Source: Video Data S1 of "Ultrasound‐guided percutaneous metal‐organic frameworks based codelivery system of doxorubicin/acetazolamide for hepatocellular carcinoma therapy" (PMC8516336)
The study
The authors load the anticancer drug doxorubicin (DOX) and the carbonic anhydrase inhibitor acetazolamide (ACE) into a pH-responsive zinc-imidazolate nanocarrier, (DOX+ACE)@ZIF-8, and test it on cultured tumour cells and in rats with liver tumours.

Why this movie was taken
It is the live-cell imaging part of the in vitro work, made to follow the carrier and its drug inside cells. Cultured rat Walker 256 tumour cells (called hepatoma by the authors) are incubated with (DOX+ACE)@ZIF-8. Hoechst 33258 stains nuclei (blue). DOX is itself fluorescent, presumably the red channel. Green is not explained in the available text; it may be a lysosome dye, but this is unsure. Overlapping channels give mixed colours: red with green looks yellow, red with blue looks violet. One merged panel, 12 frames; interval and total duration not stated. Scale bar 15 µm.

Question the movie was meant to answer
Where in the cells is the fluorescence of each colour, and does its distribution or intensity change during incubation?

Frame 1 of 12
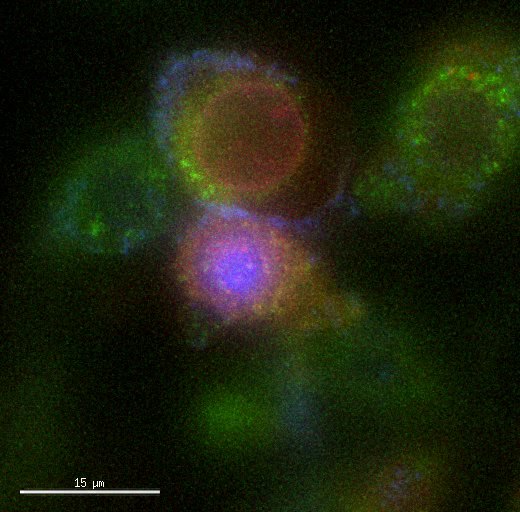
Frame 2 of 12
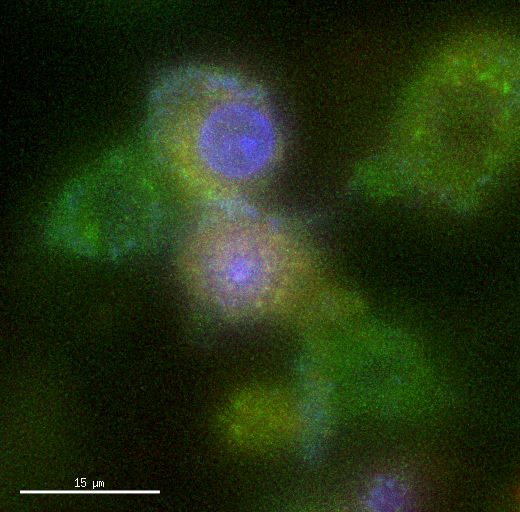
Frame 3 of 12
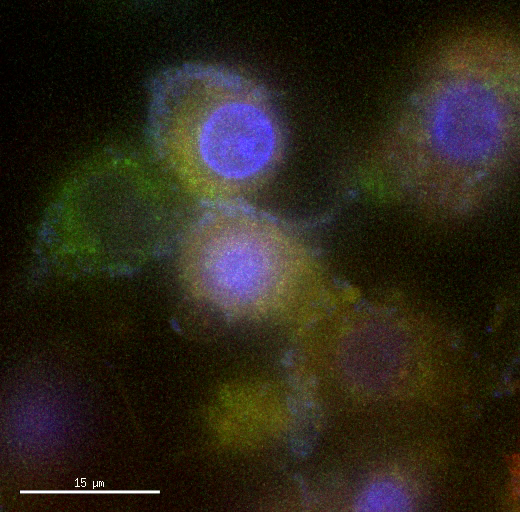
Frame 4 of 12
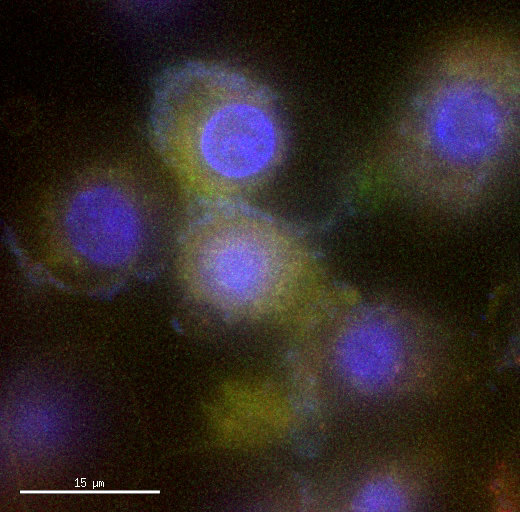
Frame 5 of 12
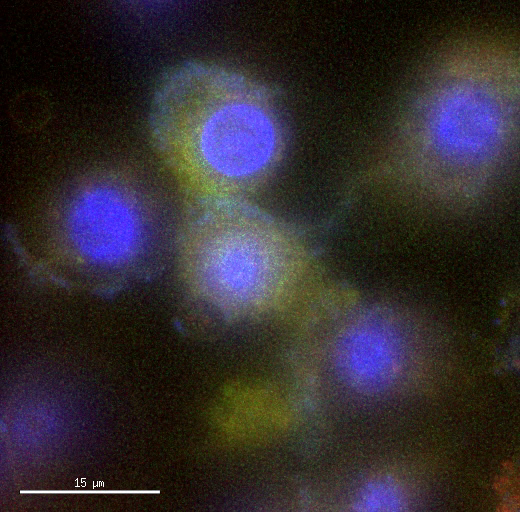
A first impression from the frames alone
Presumed drug signal jumps when the cell becomes Hoechst-permeable. Seen: presumed DOX rises in the right-hand cell around frame 3 and in the left cell around frame 4, close to each nucleus's staining, then holds. The neighbour below the upper cell, the only clearly Hoechst-positive nucleus in frame 1, is also the richest in this signal then. Inference: much of the visible cell loading may follow loss of the permeability barrier, with free drug flowing in or vesicle drug becoming unquenched, rather than tracking gradual carrier uptake. This would change how DOX intensity is read as delivery. The reverse order, in which internal drug release causes the permeability change, is equally possible at this sampling. Hoechst spill-over is another alternative, though DOX levelling while Hoechst keeps rising argues against it as the whole cause.

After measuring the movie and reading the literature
Drug signal and Hoechst rise nearly together
In 6 of 6 cells of one short film, the red, presumed drug signal made its early rise within about one frame of the nucleus turning blue, but one cell was already mostly red beforehand and the film cannot show whether membrane failure lets drug in, drug release kills the cell, or both simply happen early.

The tests needed to assign cause cannot be run here: there is no impermeant dye, untreated or low-light control, stated frame interval or second cell movie, and Figure S4 could not be opened. What follows concerns six timed cells in one film, two of them poorly focused.

The first reader saw the presumed drug signal jump as nuclei took up Hoechst. The coincidence is real in outline. The largest red and blue steps share a frame in 5 of 6 cells and are one frame apart in the sixth. Shuffling gives p=0.033 for six cells, but p=0.17 for the four in focus, and red rises across much of the lower and right field at frame 3, haze included. The left cell's jump is much smaller after local subtraction.

The jump is not general. The upper cell was at 79% of its later red while still unstained, and its net whole-cell red stayed at 62 when its nucleus turned blue. In all six cells some red, 27-79%, was present before blue passed 10%. Red reaches half-plateau first in 6 of 6, but measured from each cell's starting level the lead is near one frame only in the lower-right cell, smaller in four and slightly negative in the upper cell. Those fractions come from interpolation between frames. Fast drug entry followed by slow Hoechst filling would look the same. I therefore withdraw a general drug-first claim as well as the membrane-first one.

Nuclei shrink with the blue step in 2 of 6 cells, and green puncta fade in 3 of 4, but not in the lower-right cell. This suggests damage; death, lysosome rupture and barrier loss are not shown. Hoechst is a live-cell dye and was washed away before the carrier was added; membrane loss is normally read with PI. Spill-over and global gain are minor.

The source paper reads the same film as drug released into nuclei because violet increases. In 3 of 4 in-focus cells red is at most 1.2 times brighter in nucleus than cytoplasm, so much of the violet change here comes from blue appearing. That is a caution about reading the merge, not evidence that no drug reached nuclei.

The nearest opened paper, PMC5261000, already shows loss of LysoTracker with doxorubicin moving out of lysosomes; PMC9913797 shows light-activated doxorubicin causing membrane loss. Only the timing in these six cells is left as new, and it does not settle cause. Fast imaging with a spectrally separate impermeant dye and a low-light control would.

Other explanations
1. Barrier loss lets in much of the drug (first reader): 0.15. For: R, L and OL gain over half of their red at or after blue onset. Against: U, 79% red beforehand and no net gain; red half-time not later than blue in absolute terms in any of 6. Fast drug entry with slow Hoechst filling could still give this.
2. Drug released or spread first, then terminal damage: 0.15. For: U; LR lead 0.94 frame; 27-79% red before blue in 6 of 6. Against: a gradual baseline uptake explains partial pre-loading; U's own-step order is not red-first (-0.11); LR had only 32% red in its last fully unstained frame.
3. Ordinary uptake of both dyes in the same early period, coincidental timing: 0.20. For: field-wide red step, p=0.17. Against: L is later in both colours; nuclear shrinkage with blue in 2 of 6.
4. Focus change, haze or spill-over as main cause: 0.05. Contributes to L and f2; spill-over and gain are measured as minor.
Light damage could be the driver in the first explanation or in 1-2; no low-light control.

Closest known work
Nearest opened: PMC5261000. Lysosomal doxorubicin overlaps LysoTracker Green; chemically permeabilised lysosomes lose green and doxorubicin moves to nuclei. Same: green puncta loss with drug spread. Differs: chemical trigger, still images, no Hoechst-entry timing. What is left as new is only the within-cell timing in 6 cells.
PMC9913797 (opened): illuminated doxorubicin raises SYTOX-positive cells 10.09 to 37.05% in MDA-MB-231; 24 h endpoint, free drug.
PMC10745904 (opened): doxorubicin-ZIF-8 leaves lysosomes between snapshots at 1 and 4 h in HepG2; no death timing.
PMC10927899 (opened): single-cell doxorubicin time-lapse in which NucBlue falls as drug rises, opposite to this movie; drug interfered with PI.
PMC3599614 (opened): Hoechst 33342 for nuclear shape, PI for membrane disruption, in time-lapse.
Titles/abstracts only: PMC11468280, PMC1968480, PMC7466571.

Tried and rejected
My first draft said red generally arrives with or before Hoechst and counted LR as clear evidence: narrowed, because LR is only 32% red in its last frame with blue below 10%. Global red gain: rejected for f2-f3. Hoechst spill-over as main cause: rejected. Drift: none. Halo from C as the source of U's red: unlikely, cell-free places at equal distance read 8-14 against about 75. Blue puncta emptying into nuclei: not supported. Threshold area of U: unstable, not used; its summed red fell then rose. The yellow fragment as a no-nucleus control: weak, since it changes focus between f1 and f2.

